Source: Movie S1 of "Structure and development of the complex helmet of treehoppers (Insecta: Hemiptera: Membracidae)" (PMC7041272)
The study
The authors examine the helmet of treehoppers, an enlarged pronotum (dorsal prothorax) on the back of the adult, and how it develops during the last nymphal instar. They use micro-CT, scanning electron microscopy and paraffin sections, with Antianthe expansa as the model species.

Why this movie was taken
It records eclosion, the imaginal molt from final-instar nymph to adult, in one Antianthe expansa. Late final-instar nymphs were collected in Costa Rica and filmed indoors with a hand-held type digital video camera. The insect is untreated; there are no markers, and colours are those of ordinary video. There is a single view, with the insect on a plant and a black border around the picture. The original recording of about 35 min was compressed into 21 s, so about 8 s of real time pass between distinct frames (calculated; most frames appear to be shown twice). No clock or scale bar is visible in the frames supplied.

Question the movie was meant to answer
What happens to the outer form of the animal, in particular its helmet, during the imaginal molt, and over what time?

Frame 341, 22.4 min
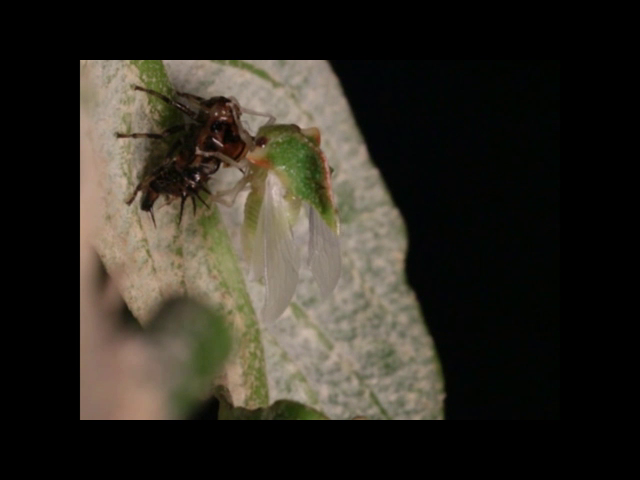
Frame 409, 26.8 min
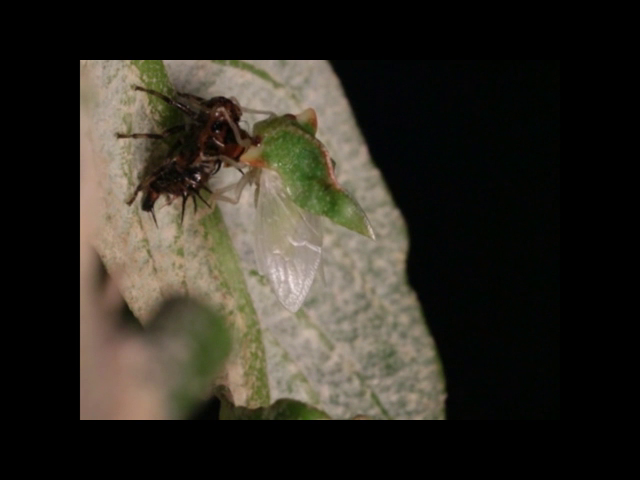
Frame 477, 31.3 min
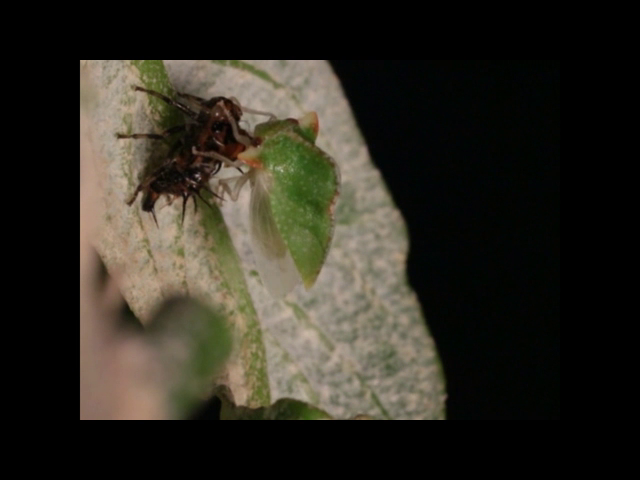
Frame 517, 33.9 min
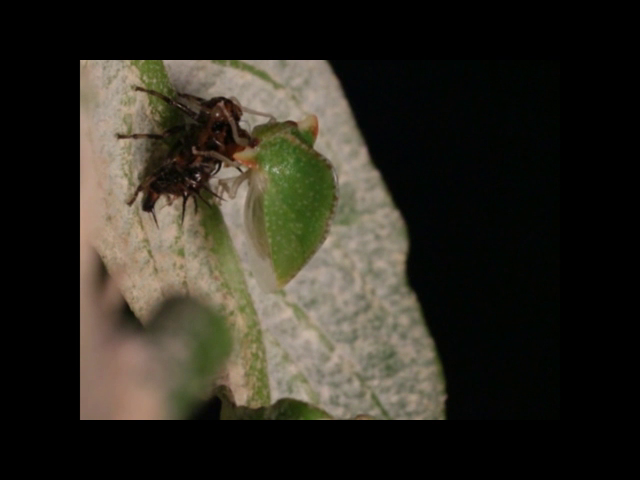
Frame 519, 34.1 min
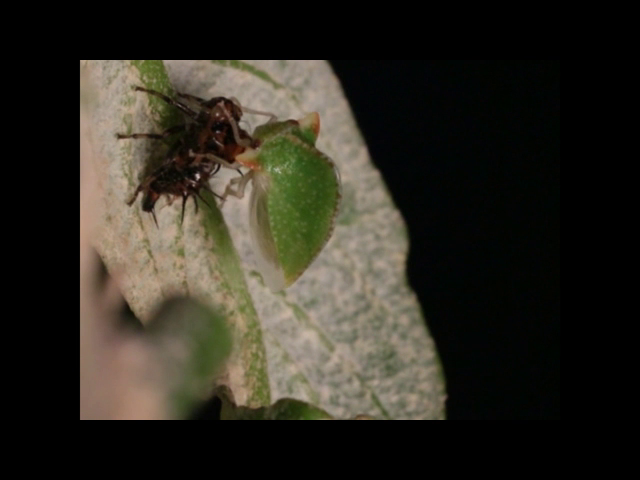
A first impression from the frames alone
The tip of the helmet fills before its base, leaving a crease that opens last as a hinge. By 25-26 min the far end of the process is plump, smooth and bright, while the region just in front of it is still darkly creased. At 27-29 min the helmet is two-lobed, with a notch between hump and spike. The notch and flank crease disappear only at about 31-33 min, while eye-to-tip distance changes little. Simple filling from the base outward would be expected to open the base first. A crease that lets fluid through but resists opening could act as a built-in hinge that turns late pressure into rotation. The mechanism is inference. The alternative is that the upper wall of this region has the most stored fold area, or is the stiffest, and so is the slowest to become taut.

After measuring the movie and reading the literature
A late-fading crease in a treehopper's expanding helmet
In one newly moulted treehopper the expanding helmet passes through a stage with a front hump and a raised rear spike, and the crease between them fades while the spike swings down, but the rear does not expand before the front and a hinge action is untested.

The tests that would decide the mechanism (three-dimensional form at the spike stage, sections, artificial inflation) cannot be run on this movie, and the test that could be run went against tip-first filling. Everything below rests on one Antianthe animal in one side view.

When this treehopper leaves its nymphal skin the helmet is a crumpled double sheet. It lengthens, raises a spike outward, then lowers it as a smooth roof over the body. The first reader proposed that the tip fills first and that a crease behind it opens last as a hinge.

The visible part is real. At 24-27 min the tip is pale and smooth while the zone in front is dark and folded. A notch and flank crease separate hump from spike and are gone by about 33 min. The background is steady.

The order is wrong. The front reached 80% of its final projected width at about 27-30 min and the rear at about 31-32 min; the front led the tip in 9 of 9 analysis settings. At 26 min the front stood at 0.77 of final width, 0.7 of length at 0.48, and the tip at 0.64. The tip is ahead only of its immediate neighbour. Nor does width show that the crease level opens last: the notch, at 0.56-0.59 of length, is not later than the region behind it. An early smooth tip more likely means fewer folds or thin cuticle there (inference).

The crease fades over the same period as the spike descends, but not in lockstep. About 17 of 44 degrees of descent came before the crest-included notch was deepest at 28.9 min, and about 16 degrees came after it was near the measurement floor. A second notch measure peaked earlier, about 26.7 min, and fits better. So fold opening may help to turn the spike, but cause is untested.

None of four other species clearly shows tip-first filling, and two contradict it. Three of four show some bend in the rear process straightening late, by eye, in different places, so no general rule is claimed.

The source paper prints the two-lobed stage in Fig. 4h, shows deep macro furrows and suggests that furrows set direction of expansion, without describing order or rotation. In beetle horns unequal furrowing is already reported to turn the horn; fly-wing macro folds open at almost no force. What is new is a timed description in one animal, of modest interest.

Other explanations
1) Tip-first filling past a closed hinge (about 5%). For: early smooth pale tip. Against: tip width is 0.55-0.67 of final at 26 min, and matures after the front in 9 of 9 settings.
2) The tip is smooth early because it has few folds or thin pale cuticle (about 60% as the cause of the pale tip; compatible with the best explanation). For: pale and pointed already at 21.6-22.4 min. Against: the pale zone lengthens, so some extension occurs there.
3) Septum bracing the rear half (about 20% as contributor). For: it lies in the posterior half. Against: cannot be located in the movie.
4) Changing tilt or roof spread seen from one side explains part of the notch or of the width order (about 15%). For: single view; axis length falls from 147 to 131 px late. Against: flank crease shading and outline notch are both seen.
5) Descent by gravity, crest (carina) pressure, or general widening rather than by the fold (about 40%). For: descent is not locked to notch depth. Against: the spike first moves outward (34 to 50 degrees, 21-26 min), so gravity alone does not suffice.

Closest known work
Nearest: PMC7041272 (source, opened): same animal, macro furrow, still of the two-lobed stage; lacks order of opening and rotation. PMC7806817 (opened by keyword): rhinoceros beetle horn base has more furrows ventrally than dorsally and so turns the horn on unfolding; same principle, but single-layered horn and no time order. PMC11634967 (opened by keyword): Drosophila wing macro folds open at almost no force, then tissue stretches, with transient curvature; same class of unfolding, different organ, and it speaks against assuming a resisting hinge. Not opened, seen only in search results: PMC5655322 (beetle horn furrows), PMC10113369 (cicada wing expansion). Two treehopper searches returned no paper on order of helmet expansion. Left as new: only the timed description (front-first width, one-sided notch, out-then-down spike) in one animal.

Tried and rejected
Green-only segmentation omitted the crest and pale tip; threshold lowered and crest added. Deep notches near the tip at about 28 min come from the highlight. The r=0.91 of notch and angle was dropped for that reason. A check failed on a library argument and was rerun as a check. White-spot tracking not attempted, as spots are indistinct before about 30 min; widths therefore compare relative positions, not the same tissue. Dropped after rechecking: that the junction is the single least opened zone, and that notch closure and descent match closely. Other movies compared by eye only.

